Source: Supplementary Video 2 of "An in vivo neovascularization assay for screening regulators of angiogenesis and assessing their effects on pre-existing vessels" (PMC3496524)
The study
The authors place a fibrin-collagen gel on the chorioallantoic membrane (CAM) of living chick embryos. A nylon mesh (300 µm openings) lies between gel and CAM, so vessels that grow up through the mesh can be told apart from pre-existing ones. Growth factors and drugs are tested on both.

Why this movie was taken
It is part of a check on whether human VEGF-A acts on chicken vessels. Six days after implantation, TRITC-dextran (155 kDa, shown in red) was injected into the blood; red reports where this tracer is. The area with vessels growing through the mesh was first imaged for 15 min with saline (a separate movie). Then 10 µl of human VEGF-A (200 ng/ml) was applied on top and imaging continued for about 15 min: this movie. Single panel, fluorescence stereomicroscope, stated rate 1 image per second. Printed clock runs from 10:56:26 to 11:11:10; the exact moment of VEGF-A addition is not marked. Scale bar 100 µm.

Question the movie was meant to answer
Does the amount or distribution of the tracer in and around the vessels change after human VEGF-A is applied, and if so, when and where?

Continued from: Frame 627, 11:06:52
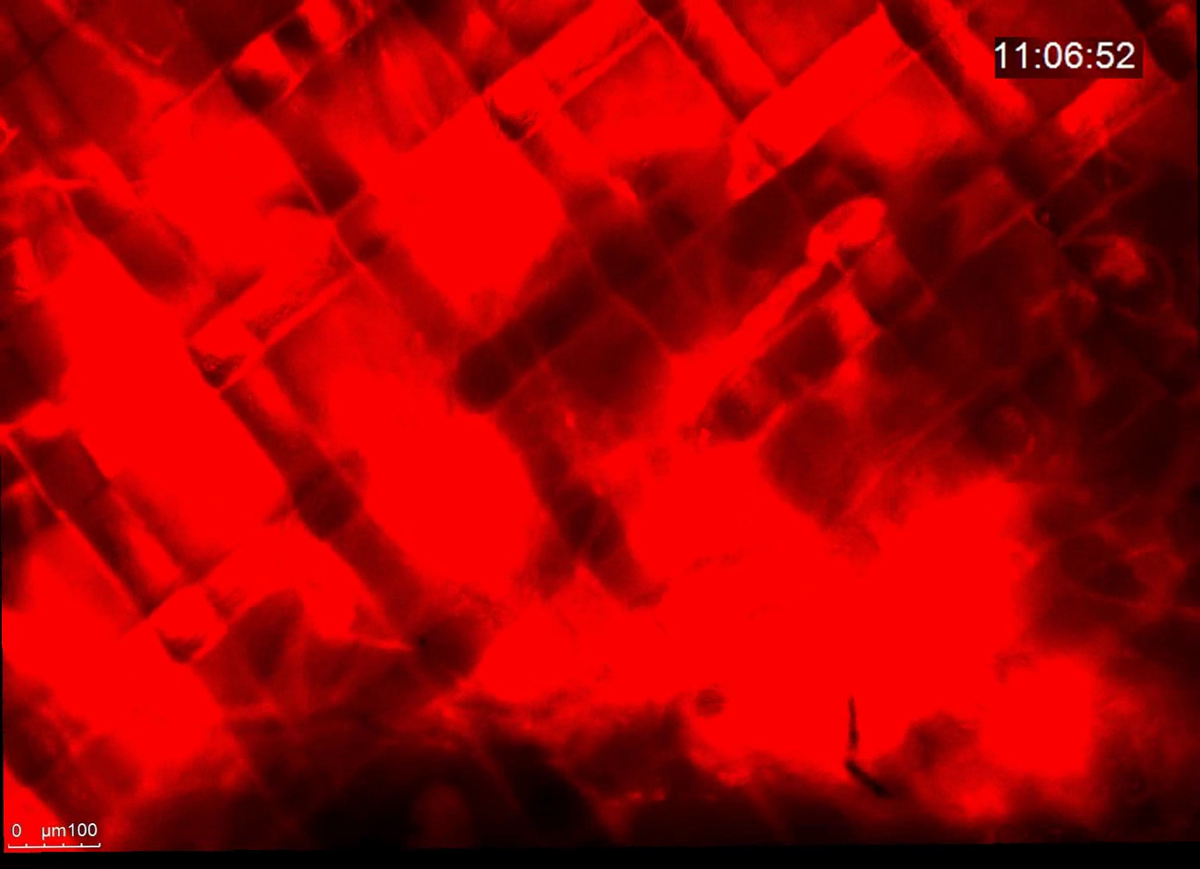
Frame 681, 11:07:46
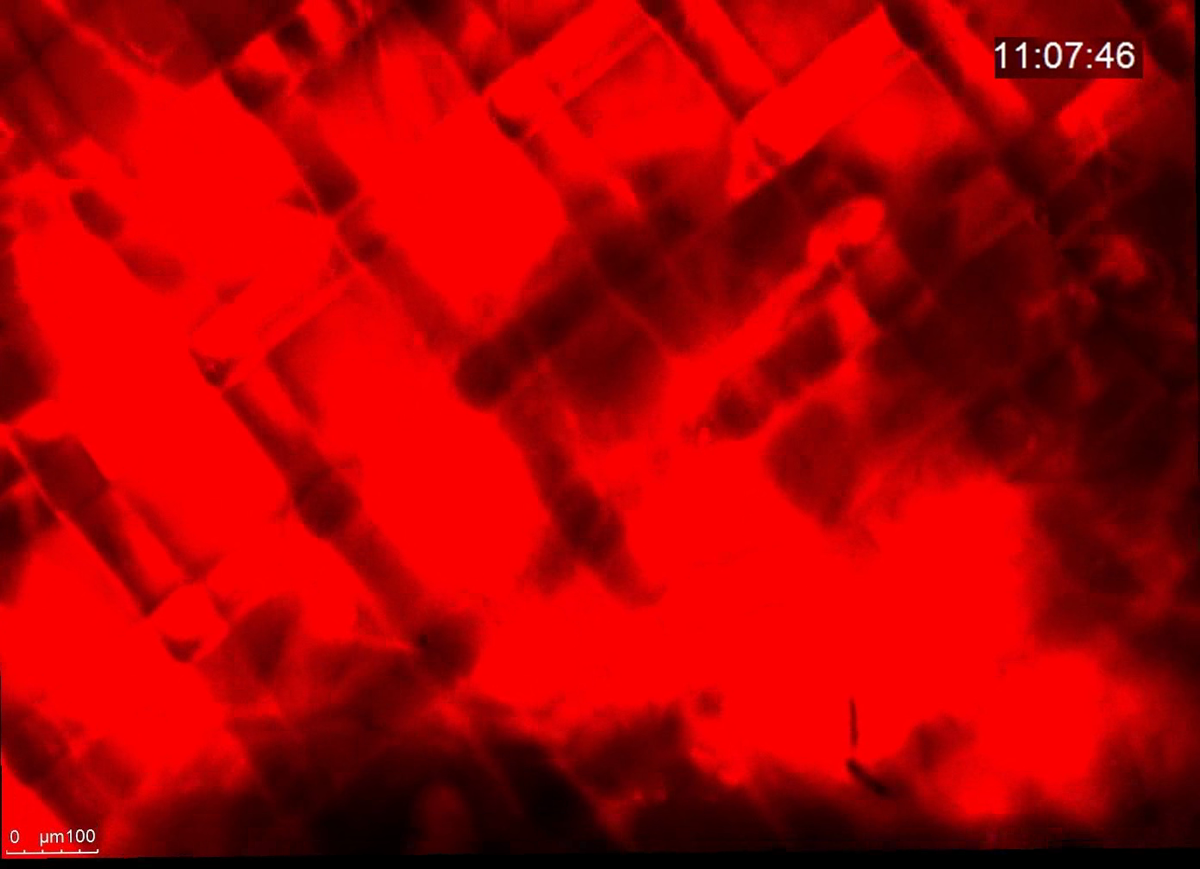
The mesh-side vessels keep losing plasma, and dextran now nearly fills several neighbouring openings. Over these 54 seconds it gradually erases the remaining texture in the network-bearing opening and in the one nearest the main pool. Most of this gain is visible by 11:07:38 while mesh strands are still crisp, so it is probably accumulation. As plasma proteins escape with the tracer, the osmotic pull holding fluid in these vessels should weaken, which could help sustain the leak.

The first pool is spreading again too, mainly around the third patch. That patch's bright edge moves outward by roughly 10-20 µm, its margin turns ragged, and the gap between it and the pool closes. Some of its vessels therefore still leak, or the dextran already there is dispersing outward.

By 11:07:46 mesh edges and fine branches soften, so depth change exaggerates the final spread and the veiling of strands. The thicker vessel is now hard to see at all. The upper long tortuous vessel blurs but still borders dark tissue, so leakage stays uneven. Gain across several openings continues to favour VEGF-A over one tear, without proving it.

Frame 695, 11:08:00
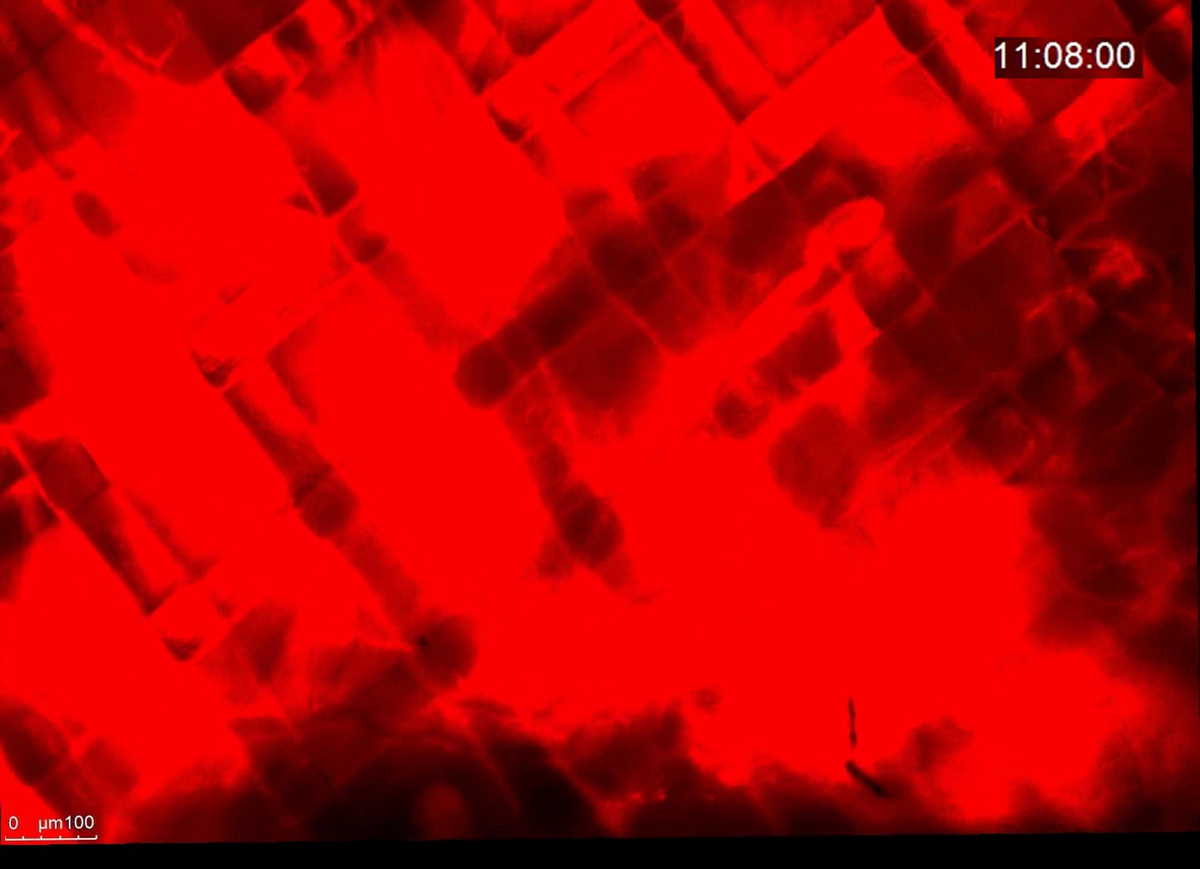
The leaked plasma stays in the gel while the membrane moves twice beneath it, and neither leak clearly advances over these 14 seconds. The tissue shifts by roughly 80 µm at 11:07:48 and 90 µm by 11:07:58, judging from the realigned scale bar, and is nearly back by 11:08:00. The embryo probably moved. The main pool keeps nearly the same outer edge and no new leak opens.

Fine branches beyond the pool sharpen by 11:07:54 and remain visible as narrow, tracer-filled lines, as do thin paired lines beside the former course of the thicker vessel. Their recovery shows that their softening was largely depth change, and that some vessels still hold dextran without obvious halos. The thicker vessel's own lumen does not return with them, so its loss of labelled plasma is lasting and is not a matter of focus.

The upper mesh openings, several strands and dark islands beside the pool also brighten. Because strands gain too, much of this is probably position or scattered light. Yet the openings filled earlier stay filled after refocusing, supporting real accumulation there. The source of the leak, VEGF-A or injury, is no clearer.

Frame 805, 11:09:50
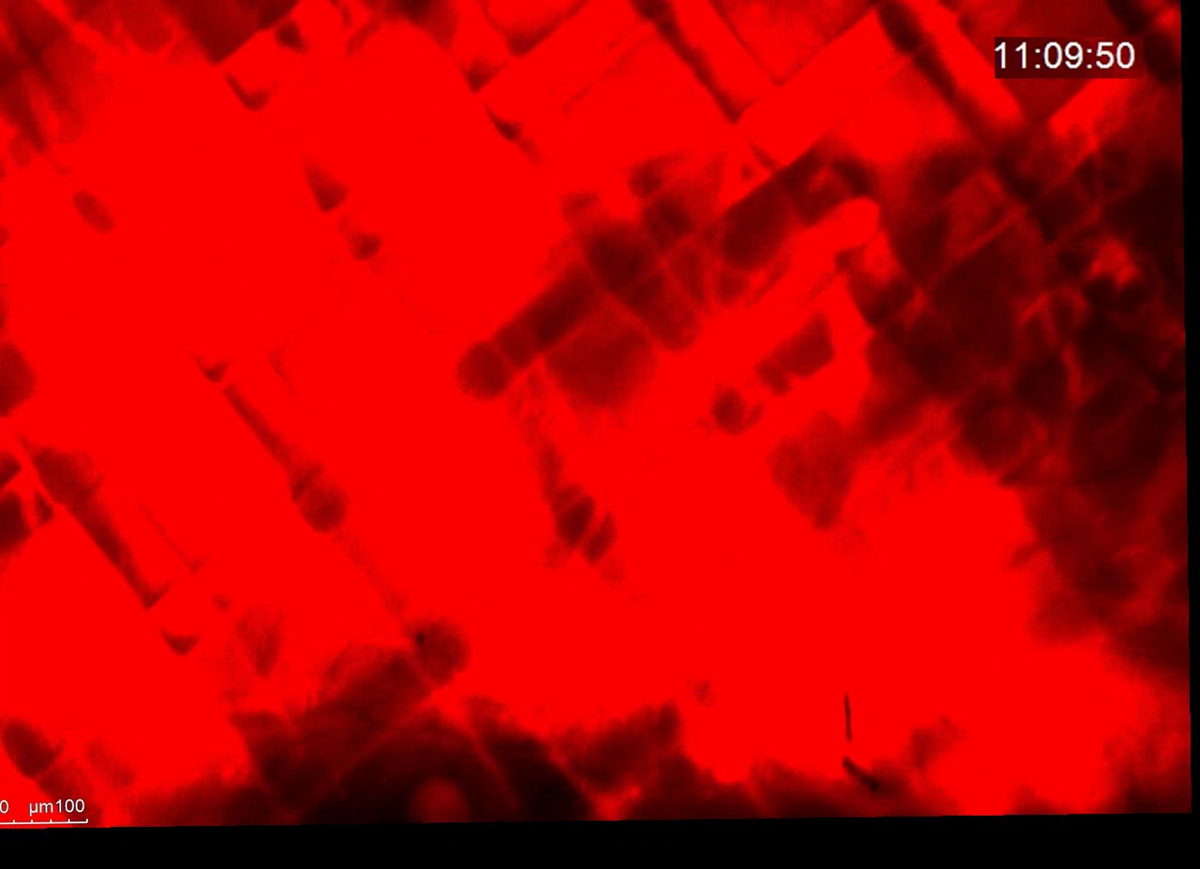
The mesh-side vessels keep leaking, and dextran now veils much of the mesh between neighbouring openings. From 11:08:18 to 11:09:32, shaded bands along several strands slowly narrow and the hazy tissue beside the tracer-poor margin brightens, while some strand edges stay readable. That steady gain probably reflects plasma accumulating in the gel around and perhaps above the strands, although saturation and scattered light can also make the openings appear to merge.

The first pool also spreads. On the third patch's side its edge moves outward by roughly 25 µm before 11:09:30, and on the opposite flank it covers the old course of the thicker vessel. A spread this gradual fits continued escape or outward diffusion better than a sudden movement.

The larger step by 11:09:50 is less trustworthy. The scale bar shifts by roughly 25 µm and the fine branches beyond the main pool blur while the tissue around them darkens, so a change in depth or tilt probably adds to the veiling. That darkening also argues against a uniform rise in exposure or circulating tracer. Broad, uneven accumulation still favours VEGF-A opening susceptible junctions over a single tear, but doesn't exclude several injuries.

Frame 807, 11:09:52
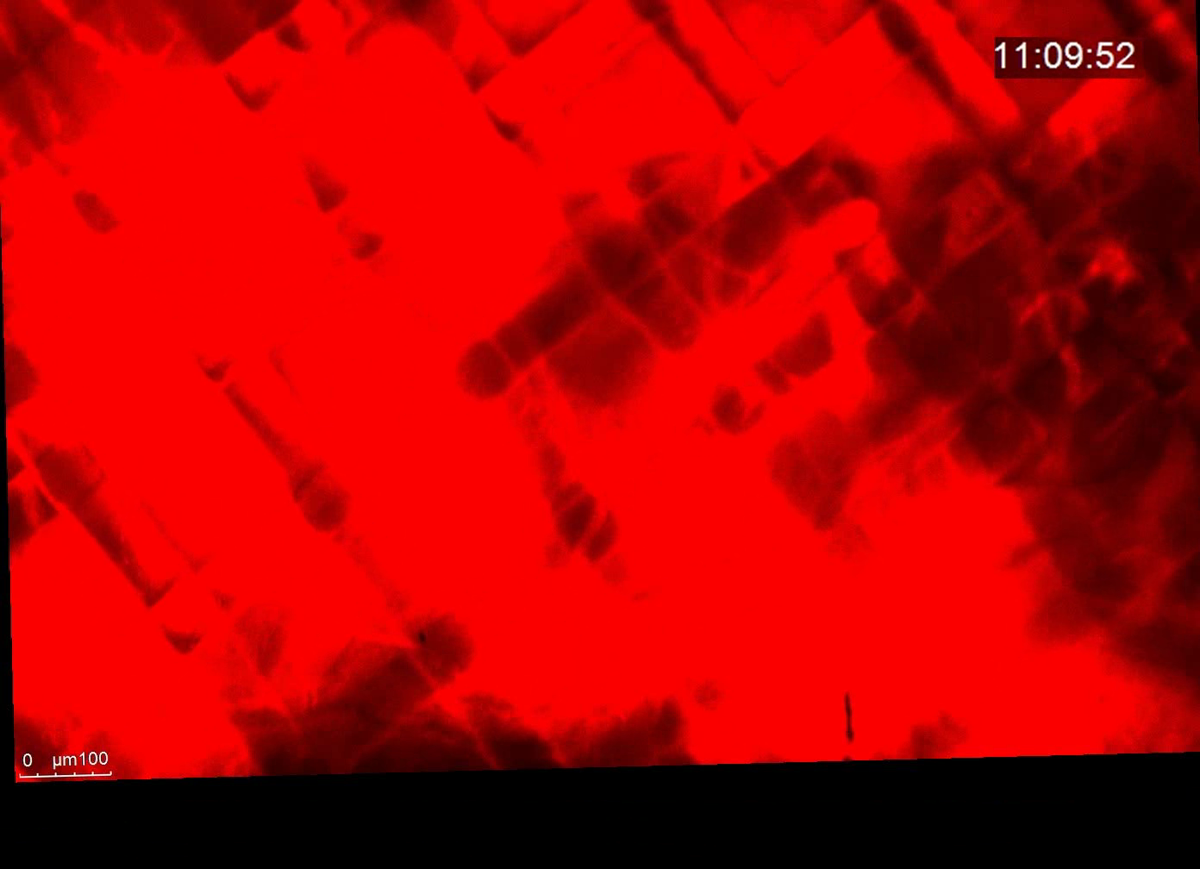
The leaked plasma stays where it was over these two seconds while the membrane moves again. The scale bar shifts by roughly 55-60 µm with a slight tilt, yet the realigned vessels and mesh barely change place, so the embryo probably moved. The lower tissue leaves the field through this shift, not because tracer was lost.

Fine branches beyond the main pool sharpen again as narrow dextran-filled lines, so they remain open and some still hold tracer without clear halos. Faint texture also returns at the pool's inner edge and around a small dark spot near its lower border. Dextran could not clear from the gel this fast, so some of the veiling at 11:09:50 was indeed blur from a change in depth.

The main pool's outer edge holds, and the mesh openings stay filled with their strands still largely veiled. That persistence supports real accumulation there, though saturation hides further gain and the cause remains unresolved.

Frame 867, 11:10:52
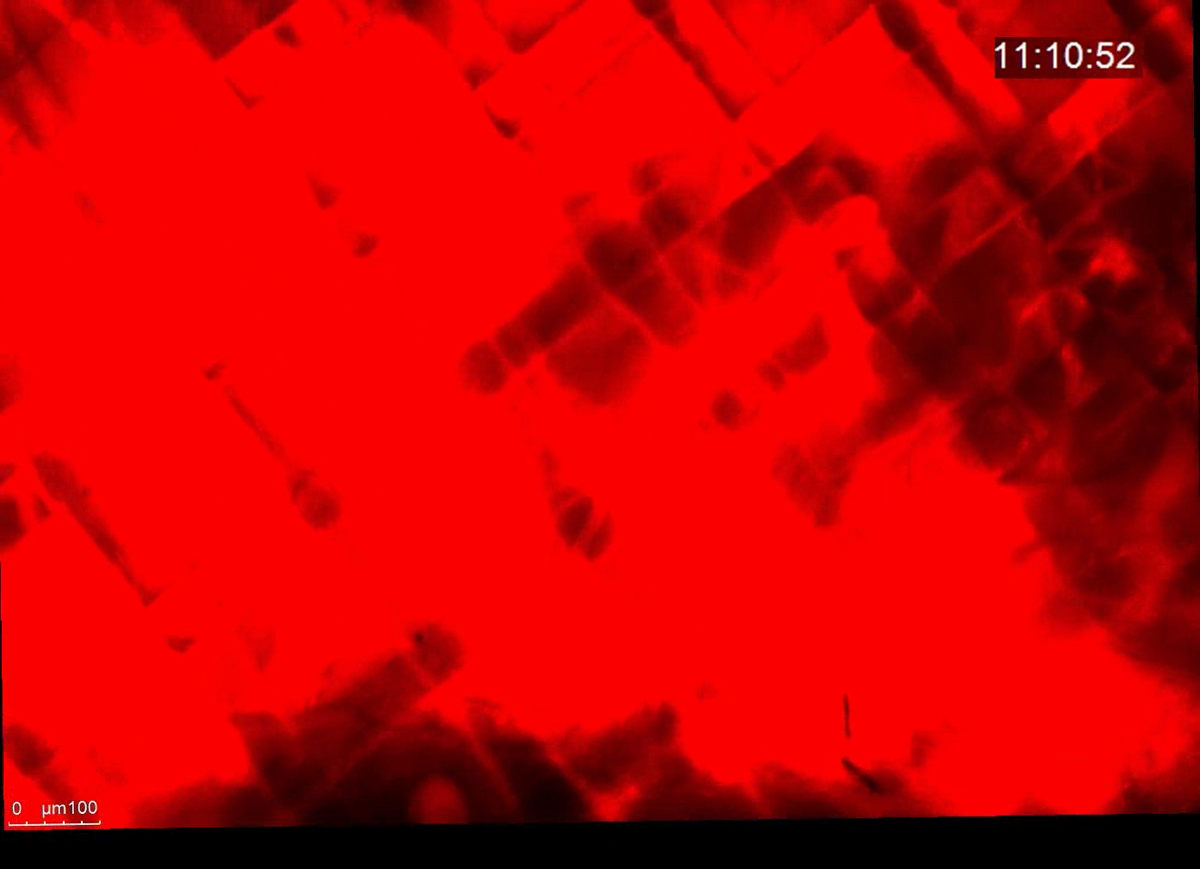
The leaked plasma is still spreading over this minute, though movement makes the last gains hard to judge. Until about 11:10:36 the dark remnants along the mesh strands and the islands beside the main pool change little. They fade and shrink mainly after that, as the embryo probably moves again: the scale bar shifts by roughly 80 µm by 11:10:42, then partly returns.

At 11:10:52 several fine branches beyond the pool are distinct again, yet the remnants stay faint. Simple blur therefore doesn't fully explain the loss of contrast, and dextran may still be collecting around the strands. However, a lasting tilt could brighten the mesh side while leaving those branches in focus, and a step this abrupt favours at least some positional effect.

The pool's edge on the third patch's side lies roughly 10-25 µm further out than at the start of the interval, part of a slow advance already under way before the movement. The fine branches still carry tracer without obvious halos. The leak thus remains uneven, which fits vessels differing in their response to VEGF-A, though injury is not excluded.

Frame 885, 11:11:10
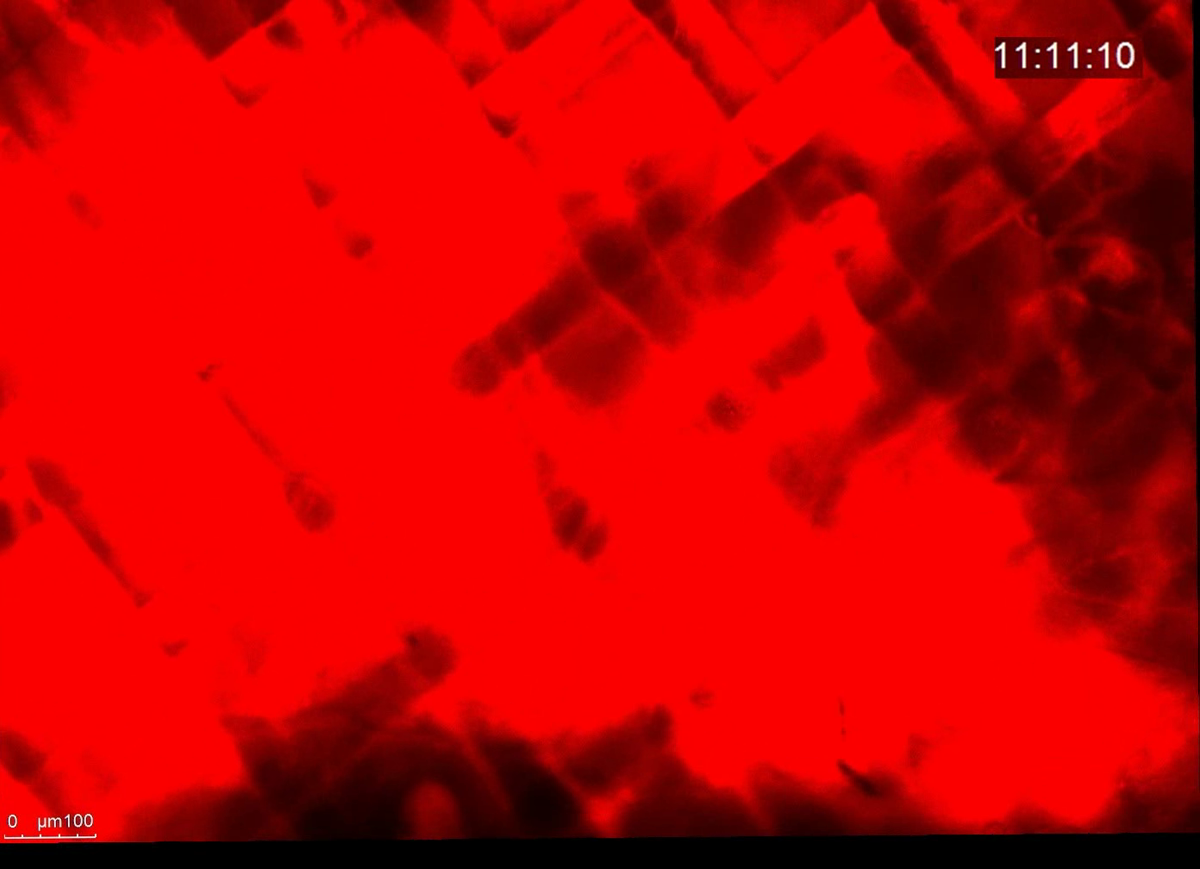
The leaked plasma remains in the gel to the end of the movie, with little further spread over these 18 seconds. The main pool keeps its outer edge, the mesh openings stay filled, and fine branches beyond the pool still hold tracer as narrow lines. A thin dark slit at the pool's lower edge breaks into specks by 11:10:58 and stays that way. Dextran may be filling this last gap, but the loss coincides with a membrane shift of roughly 45-65 µm, so a lasting change in depth is at least as likely.

Across the movie, tracer outside the vessels clearly increased: first in patches around the tangle and slit within about a minute of the start, then around the long tortuous vessel's lower loop and toward the mesh, and last across several mesh openings. In the saline movie of the same vessels nothing comparable appears in 14 minutes. Separate sites and spared branches therefore probably reflect VEGF-A loosening junctions in susceptible chick vessels. The unknown time of addition, and possible disturbance when it was applied, keep this from being certain, and saturation prevents measuring how much escaped.

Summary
New vessels from the chick CAM grow through the mesh into the gel, and their endothelium normally retains most 155 kDa dextran. At 10:56:26 tracer fills distinct vessels, with some haze around the tangle. From about 10:56:55 it collects in three focal patches around the tangle and slit, which join into a pool by 11:00:48. By 10:58:20 a fainter cloud forms at the lower loop of the long tortuous vessel; another patch follows between tangle and mesh, and both saturate by about 11:03:30. The mesh openings brighten gradually, then fill rapidly from about 11:05 to 11:07:46. The first pool slows after 11:01 but spreads again by tens of micrometres on the third patch's side after 11:06:24.

Meanwhile the thicker vessel loses its labelled plasma along a front moving about 10 µm/s at 10:57:00 to 10:57:25, refills, and fades again, lastingly, after 11:04:32. By 11:11:10 about half the field is saturated. The embryo probably moved repeatedly. The printed bar makes the mesh openings about 140 µm instead of 300, so distances and speeds may be underestimated about twofold.

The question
Yes. Extravascular tracer increases, first around the tangle and slit within a minute of the start, then at the tortuous vessel's loop and toward the mesh, then across mesh openings. Persistence after refocusing argues against blur alone. The saline movie of the same vessels brightens only slowly over 14 minutes and forms no pools, and its last values nearly match this movie's first, so the leak begins here. Human VEGF-A is therefore the likely cause. In other work on the CAM, human VEGF raised leakage of a similar dextran within 30 minutes, and buffer did not (PMC3315578).

Limits remain. Both movies print the same start time, so the clock gives elapsed time but cannot place the addition. Applying the drop could itself disturb fragile vessels. Saturation hides the amount escaped, and light from deeper vessels blurs whether new or pre-existing ones leaked. Tracer within vessels can be followed only where the surroundings stay dark.

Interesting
First, leakage starts focally and spreads in order: tangle and slit, tortuous loop, mesh openings some eight minutes later. VEGF-A may arrive later there, or deeper, pre-existing vessels may respond differently. In mouse skin, leakage starts about two minutes after VEGF-A and fades within about 6 to 12 minutes (PMC6048163). I am confident of the order, less so of the cause. Co-applying labelled VEGF-A, with confocal depth imaging and a VEGFR2 inhibitor, would test this.

Second, fine branches beyond the pool stay narrow and without clear halos to the end, and the tortuous vessel's upper stretch stays sharp long after its lower loop leaks. They may have tighter junctions, more pericytes, lower pressure or less VEGF-A exposure. Confidence is moderate, since weak leakage could be missed. Staining the same vessels for VE-cadherin, pericytes and VEGFR2 would help.

Third, the thicker vessel's labelled plasma is replaced from the end nearest the leak while its walls keep their spacing and its surroundings stay in focus. It stays evenly filled throughout the saline movie. Plasma loss in the leaking vessels it joins might send in blood crowded with red cells, or pressure lost there might slow its flow. I am confident that the contents changed, less so of the reason. Labelled red cells and fast confocal imaging would show packing and flow.

